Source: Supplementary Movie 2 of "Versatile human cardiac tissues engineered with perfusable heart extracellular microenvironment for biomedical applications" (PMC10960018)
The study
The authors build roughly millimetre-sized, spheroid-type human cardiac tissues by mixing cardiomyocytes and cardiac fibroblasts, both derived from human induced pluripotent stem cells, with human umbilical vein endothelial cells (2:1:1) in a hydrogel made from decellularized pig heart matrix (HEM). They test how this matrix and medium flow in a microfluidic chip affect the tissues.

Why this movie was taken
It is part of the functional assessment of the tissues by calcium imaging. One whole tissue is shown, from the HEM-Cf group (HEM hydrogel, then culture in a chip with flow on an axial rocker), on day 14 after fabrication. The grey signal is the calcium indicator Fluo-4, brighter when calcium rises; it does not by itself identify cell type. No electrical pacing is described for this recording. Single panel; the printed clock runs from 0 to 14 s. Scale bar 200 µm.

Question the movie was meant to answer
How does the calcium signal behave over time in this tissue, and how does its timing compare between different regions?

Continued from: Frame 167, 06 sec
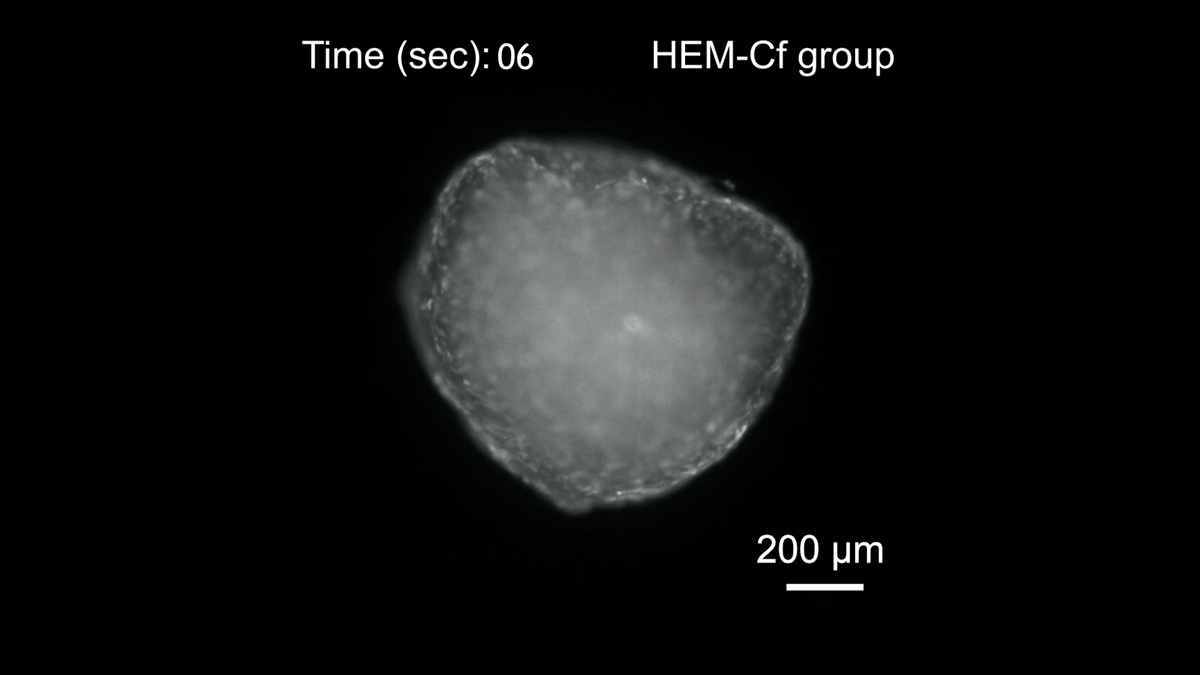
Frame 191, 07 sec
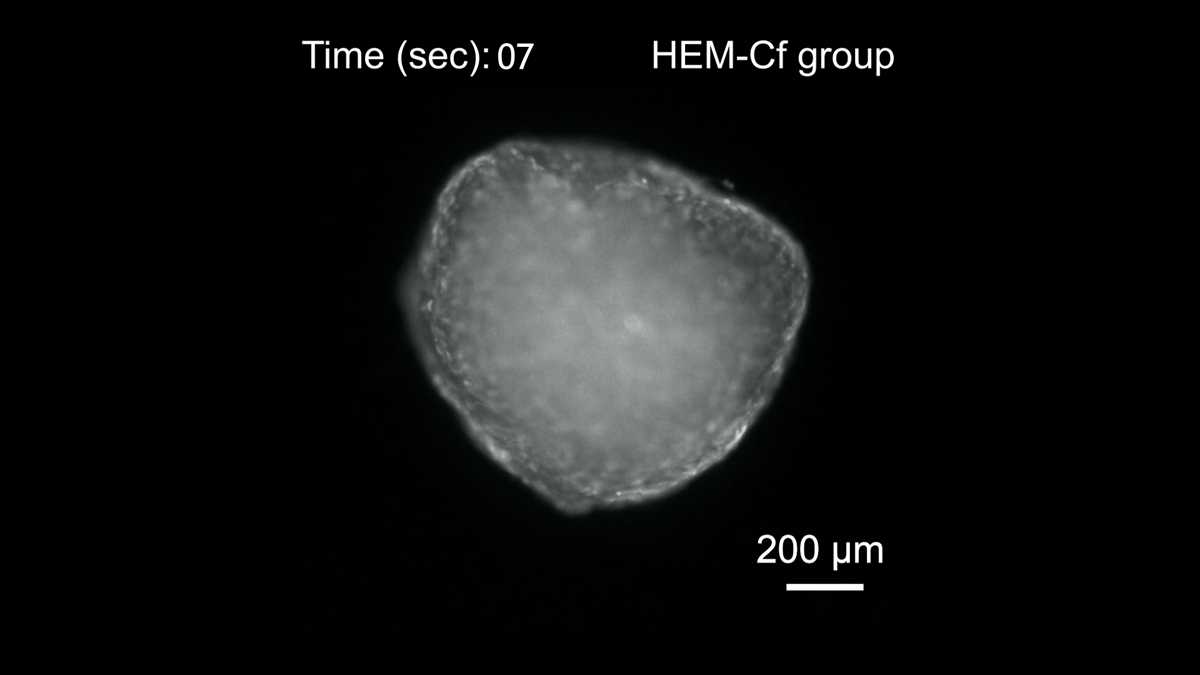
The cardiomyocytes fire a tenth calcium transient, recover, and start an eleventh. Fluo-4 jumps just after the turn to clock second 07, peaks briefly, fades in graded steps through most of the cycle, then jumps again within that second. Nine cycles have now taken 6.75 s, an average of 80 beats per minute.

The current frame catches the new calcium release before contraction: margin and interior are brighter than in the previous frame, yet the outline has moved by less than 2 µm. In the tenth beat the edge again bulged after the upstroke and recovered as calcium fell.

The first trace of both upstrokes shows where they begin. The flank that will be drawn inward brightens first, while the opposite shoulder is still at its low level, and the tissue has not yet moved; the rest follows within about 50 ms. The activity therefore probably originates in or near that flank and spreads across, although camera readout order remains a rival explanation. Rounded interior patches beneath the indented margin join the same sweep. They are probably groups of cardiomyocytes near the focal plane, and they support calcium cycling inside the tissue as well as at its edge.

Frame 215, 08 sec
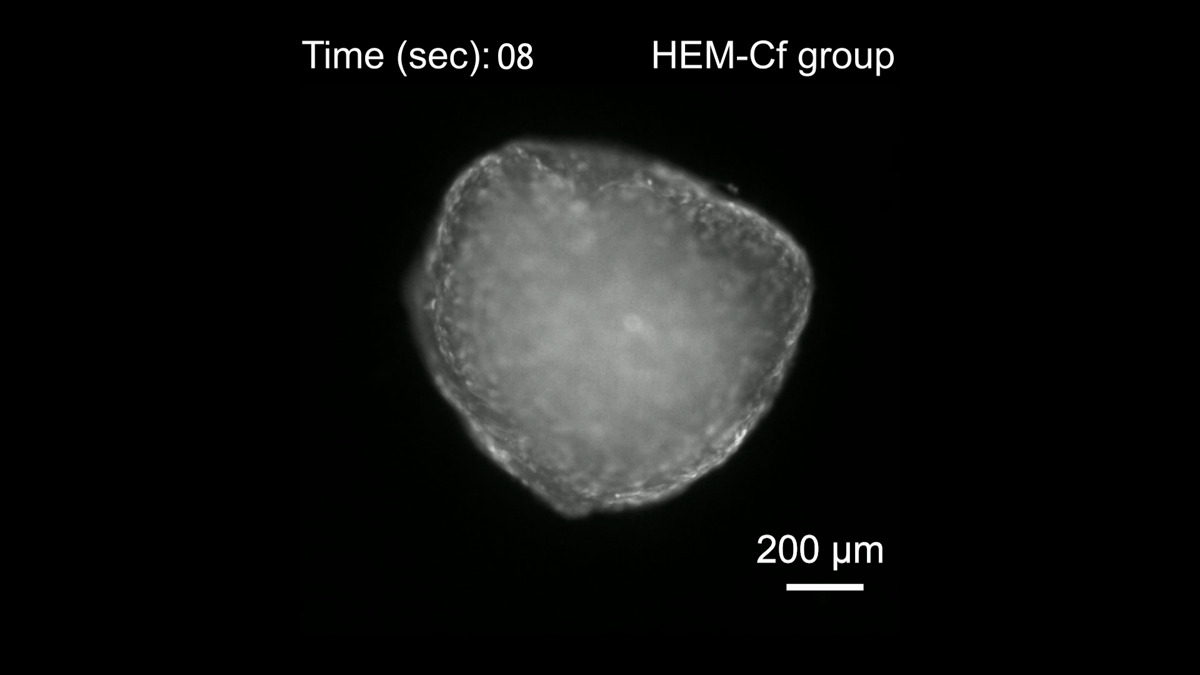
The cardiomyocytes complete the eleventh calcium transient and fire a twelfth, leaving the tissue contracted with the new signal just past its peak. Fluo-4 peaks near the turn to clock second 08, fades in graded steps to a low level, and then jumps sharply within that second. This fits the established rhythm of about 80 beats per minute, with no pause or extra beat.

The two end frames catch opposite sides of the cycle. Overall calcium signal is broadly similar, but the tissue is nearly relaxed in the earlier frame, whereas now one upper flank is drawn inward by about 17 µm and the opposite edge bulges by about 10 µm. Contraction therefore depends on recent calcium history as well as its momentary level, probably because troponin binding and crossbridge force lag the rise and outlast the start of clearance.

The twelfth upstroke is caught further along than the last, yet keeps the same order: the inward-drawn flank has completed its rise when the opposite shoulder is only halfway. This again fits one wave crossing a coupled network.

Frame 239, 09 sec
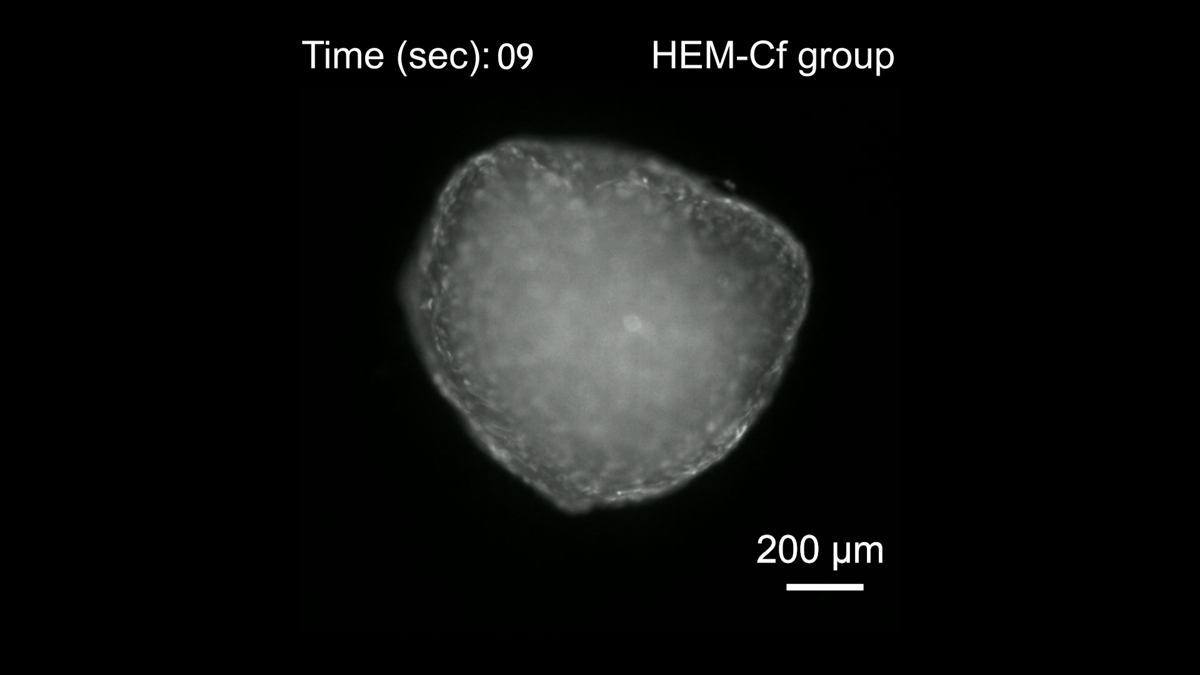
The cardiomyocytes clear calcium from the twelfth transient and fire a thirteenth that has almost decayed by the current frame. Fluo-4 rises abruptly during clock second 09, then fades more slowly. The signal and outline now nearly match the same late phase of the preceding beat, so calcium removal still keeps pace with no visible diastolic build-up.

In the thirteenth beat the bulging edge has moved little when the glow first jumps, stays outward as the signal starts to fade, and has largely recovered now, again fitting force that follows the calcium rise and outlasts its peak.

The upstroke again begins on the inward-drawn flank and ends on the opposite shoulder, so the origin is probably on that side. In other iPSC-derived cardiomyocytes, ryanodine weakens the spontaneous transients and slows their rhythm [PMC3069979], so sarcoplasmic reticulum release helps set such automaticity, alongside membrane pacemaker current. This recording cannot separate these, nor credit perfusion for the regularity without a comparison tissue.

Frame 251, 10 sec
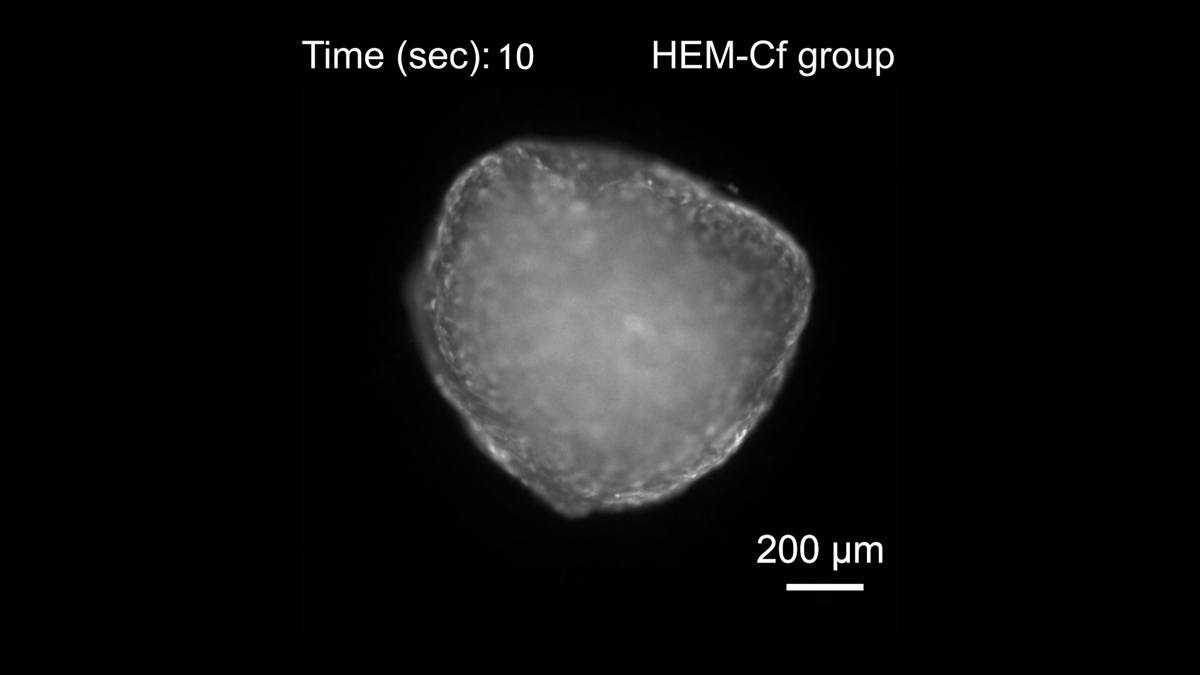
The cardiomyocytes finish clearing calcium from the thirteenth transient, then fire a fourteenth that the current frame catches just past its peak, with the tissue contracted. Fluo-4 is still falling slowly at the turn to clock second 10, climbs within about 0.1 s along the rim and more faintly inside, and is now starting to fade. The four cycles since the tenth upstroke took 3.04 s, or 79 beats per minute, with no pause or extra beat.

Contraction again follows calcium: the outline has barely changed when the rim starts to brighten, then one flank draws inward by about 18 µm as the opposite and lower edges move outward, while the central bright structure stays almost fixed.

The inward-drawn flank is about three-fifths risen when the opposite shoulder has gained a fifth, and the rounded patches near the indentation follow in the same sweep. The beat is therefore shared, probably through gap junctions, but staggered by a few tens of milliseconds, with the leading flank as its likely side of origin.

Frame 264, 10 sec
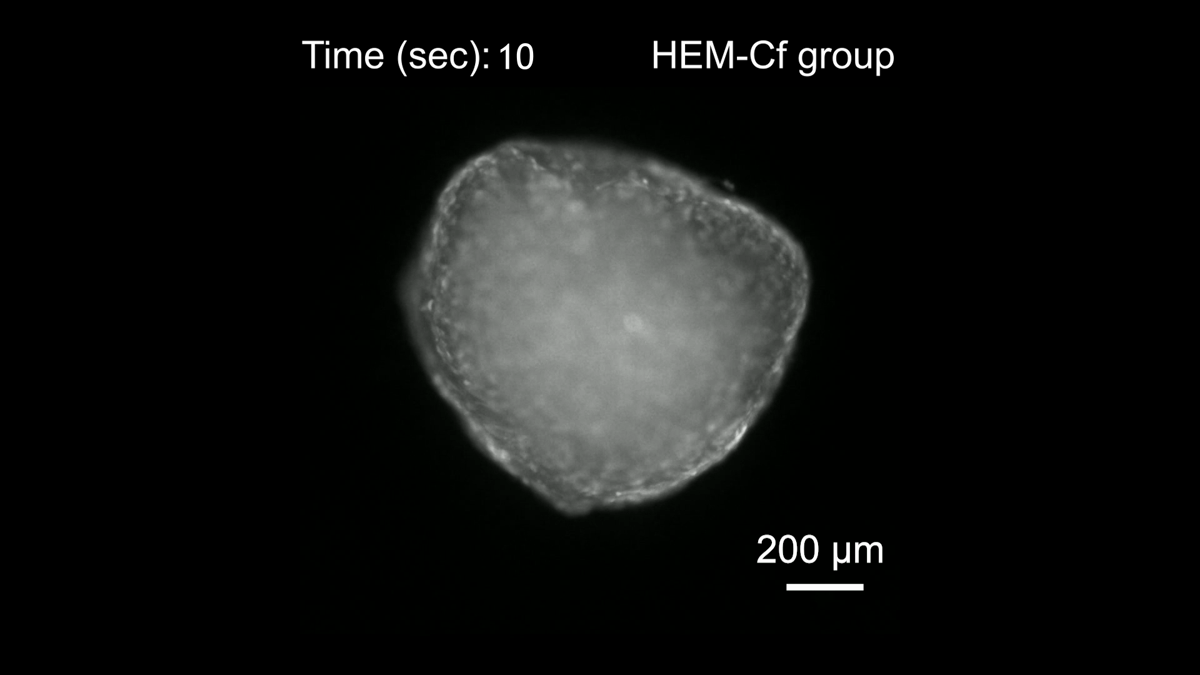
The cardiomyocytes clear the fourteenth calcium transient, relax, and start a fifteenth, which the current frame catches on its upstroke. Fluo-4 fades in graded steps to a brief low, then rises abruptly along the margin and more faintly in the interior. The cycle again lasts about 0.76 s, in keeping with 79 beats per minute.

The bulging edges stay outward while the signal starts to fade, then move back alongside the calcium decline and are still again before the dye signal bottoms out. Now the rim is bright once more, but the inward-moving flank has covered only about 4 µm of its path and the opposite edge 1 µm, because crossbridges have probably not yet built much force. Movement therefore cannot easily explain this brightening.

Elongated cells along the lower flank sit within the renewed glow, which could come from cardiomyocytes beside or beneath them. The rise starts on the flank that is drawn inward, and the opposite shoulder is almost unchanged at that moment, so excitation probably spreads from that side.

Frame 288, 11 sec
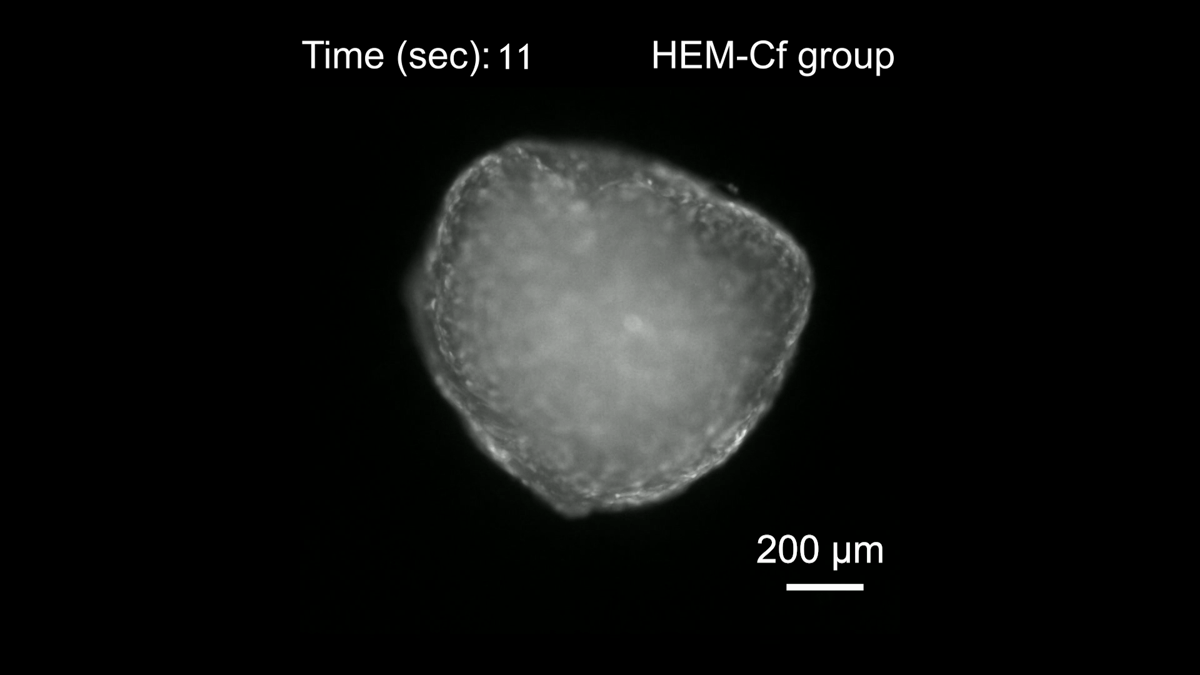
The cardiomyocytes complete the fifteenth calcium transient and fire a sixteenth, which the current frame catches just past its peak with the tissue contracted. Fluo-4 fades gradually to its low, then jumps along the margin and more faintly inside late in clock second 11. Six cycles since the tenth upstroke give 79 beats per minute, with no visible pause or extra beat.

Contraction continues to lag: the bulging edge keeps moving slightly outward as the calcium plateau ends. Compared with the nearly relaxed previous frame, the two flanks have shifted in the same direction, one inward by about 13 µm and the other outward by about 10 µm, and the lower edge has moved outward too, while the central structure stays put. The beat therefore seems to shear or rock the tissue, probably about an attachment or stiffer region, rather than shrink it evenly.

The first faint rise of the sixteenth beat appears on the inward-drawn flank while the opposite shoulder is still at its low, so coupling with activation from that side remains likely.

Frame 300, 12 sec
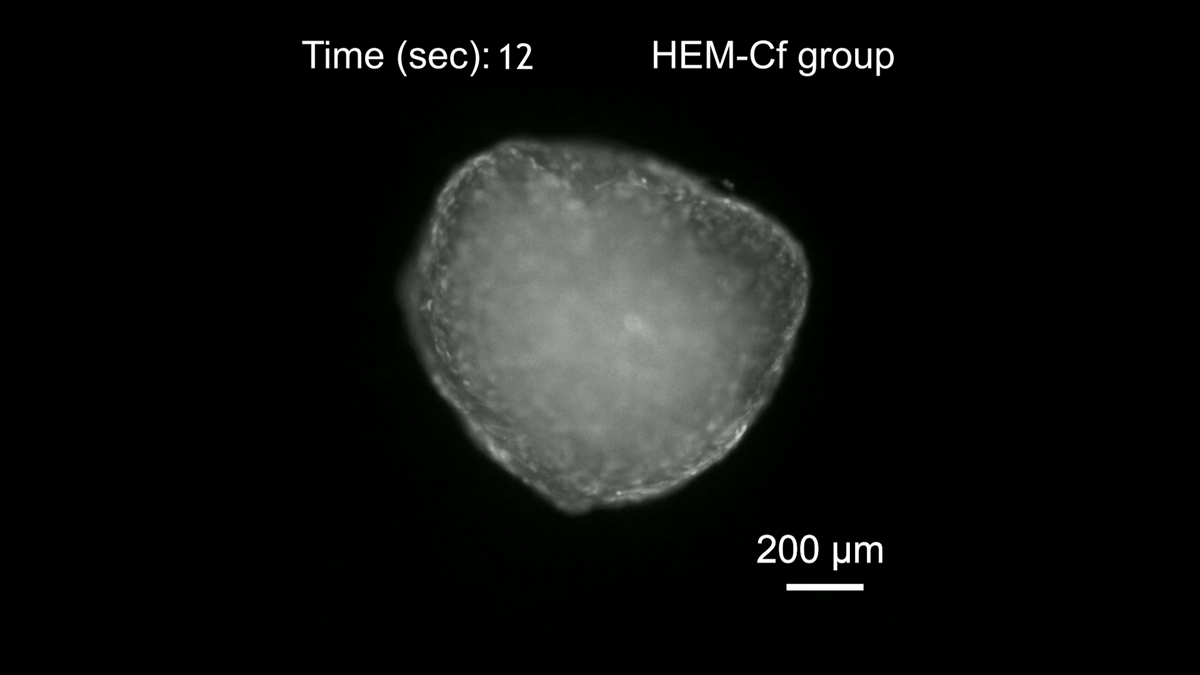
The cardiomyocytes clear calcium from the sixteenth transient, relax, and fire a seventeenth that the current frame catches more than halfway up its upstroke. Fluo-4 fades in graded steps along the margin and in the interior, reaches a brief low, then jumps within a single frame. Seven cycles since the tenth upstroke still give about 79 beats per minute.

Relaxation accompanies calcium removal: the signal is already fading while the bulging edge stays outward, and both upper flanks then drift back as the lower tip retracts. The central structure barely moves, so this reverses the earlier rocking deformation, probably through crossbridge detachment and elastic recoil of cells and matrix.

The renewed brightening comes with the outline displaced by less than 1 µm, so it is fresh calcium release rather than movement. The lower flank glows most in absolute terms, but the flank that will be drawn inward is furthest ahead, with about nine-tenths of its rise complete against two-fifths on the opposite shoulder, so brightness alone would mislead about where the beat begins.

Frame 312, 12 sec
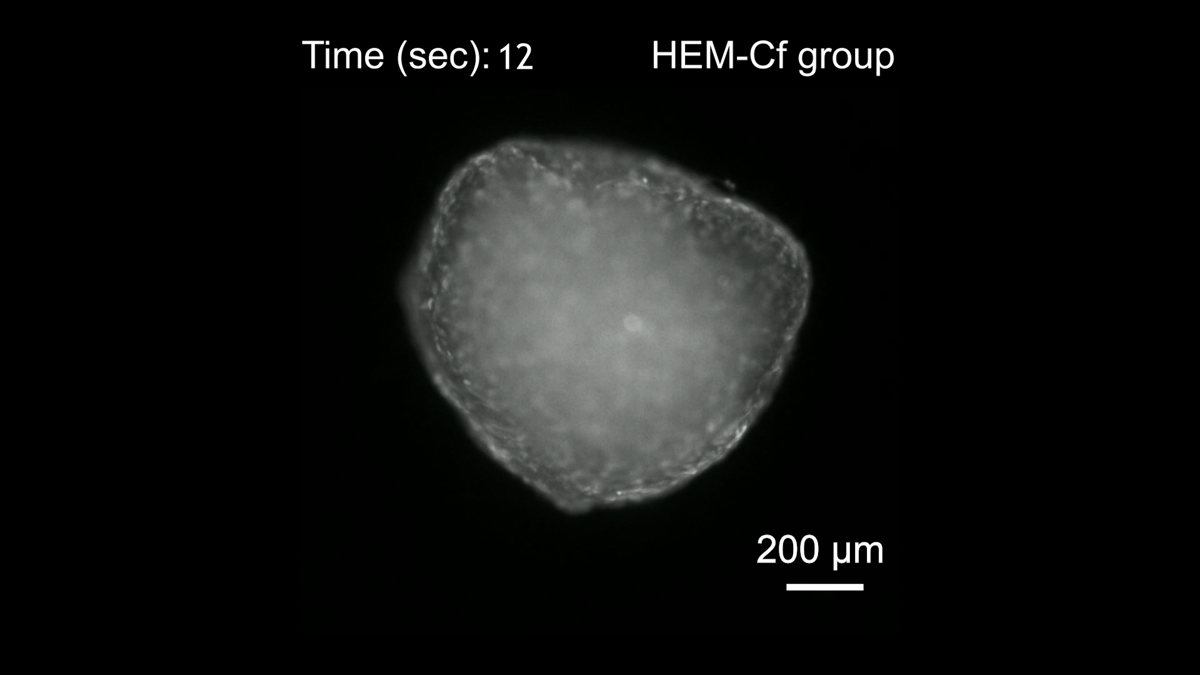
The cardiomyocytes carry the seventeenth calcium transient through its peak and most of its decay. Fluo-4 completes its rise almost at once, then fades in graded steps within clock second 12 and ends lower than in the previous frame. SERCA and the sodium-calcium exchanger have probably cleared most of this release.

Force again trails calcium: the bulging edge reaches its farthest point as the glow is just beginning to fade. The outline is now almost relaxed, with less than 3 µm of residual displacement, so relaxation is finishing after most of the calcium signal has declined.

The shoulder that was last to rise catches up within about 50 ms, after which opposite margins and the rounded patches beneath the indentation stay high together and fall together. So the regional difference is confined to a short stagger at the onset, as expected when a wave crosses a small coupled tissue much faster than a transient lasts. One spontaneous rhythm still fits.

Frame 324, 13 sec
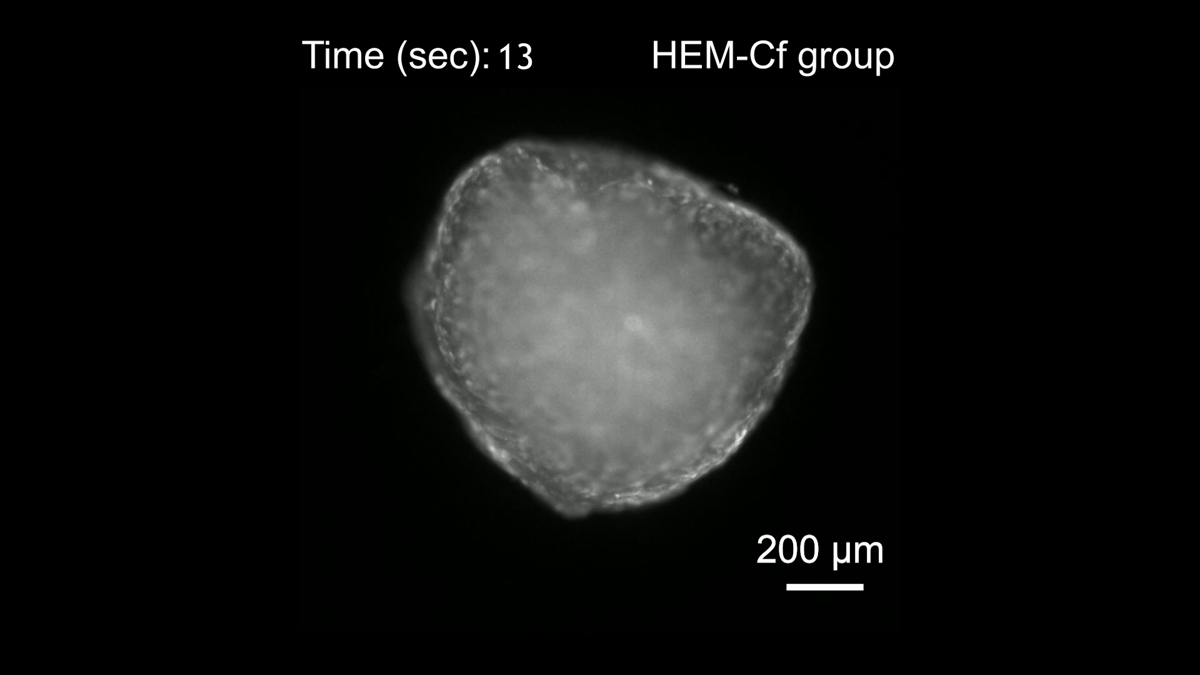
The cardiomyocytes finish clearing the seventeenth calcium transient and fire an eighteenth that the current frame catches just past its peak, with the tissue contracted. Fluo-4 jumps early in clock second 13, most clearly along the margin, and is starting to fade. Eight cycles since the tenth upstroke took 6.1 s, so about 79 beats per minute still holds, with no visible pause or extra beat.

The rim starts to brighten while the outline is relaxed; then one upper flank is drawn inward by about 18 µm as the opposite edge and the lower margin move outward by about 9 to 11 µm around the almost fixed central structure. The same deformation returning each beat suggests a stable mechanical layout, probably set by uneven stiffness, attachment or cardiomyocyte content.

The activation order is just as stable: the inward-drawn flank is over half risen when the opposite shoulder has gained less than a fifth, with the centre and the patches beneath the indentation in between. One coupled, probably spontaneous rhythm entering from that flank fits.

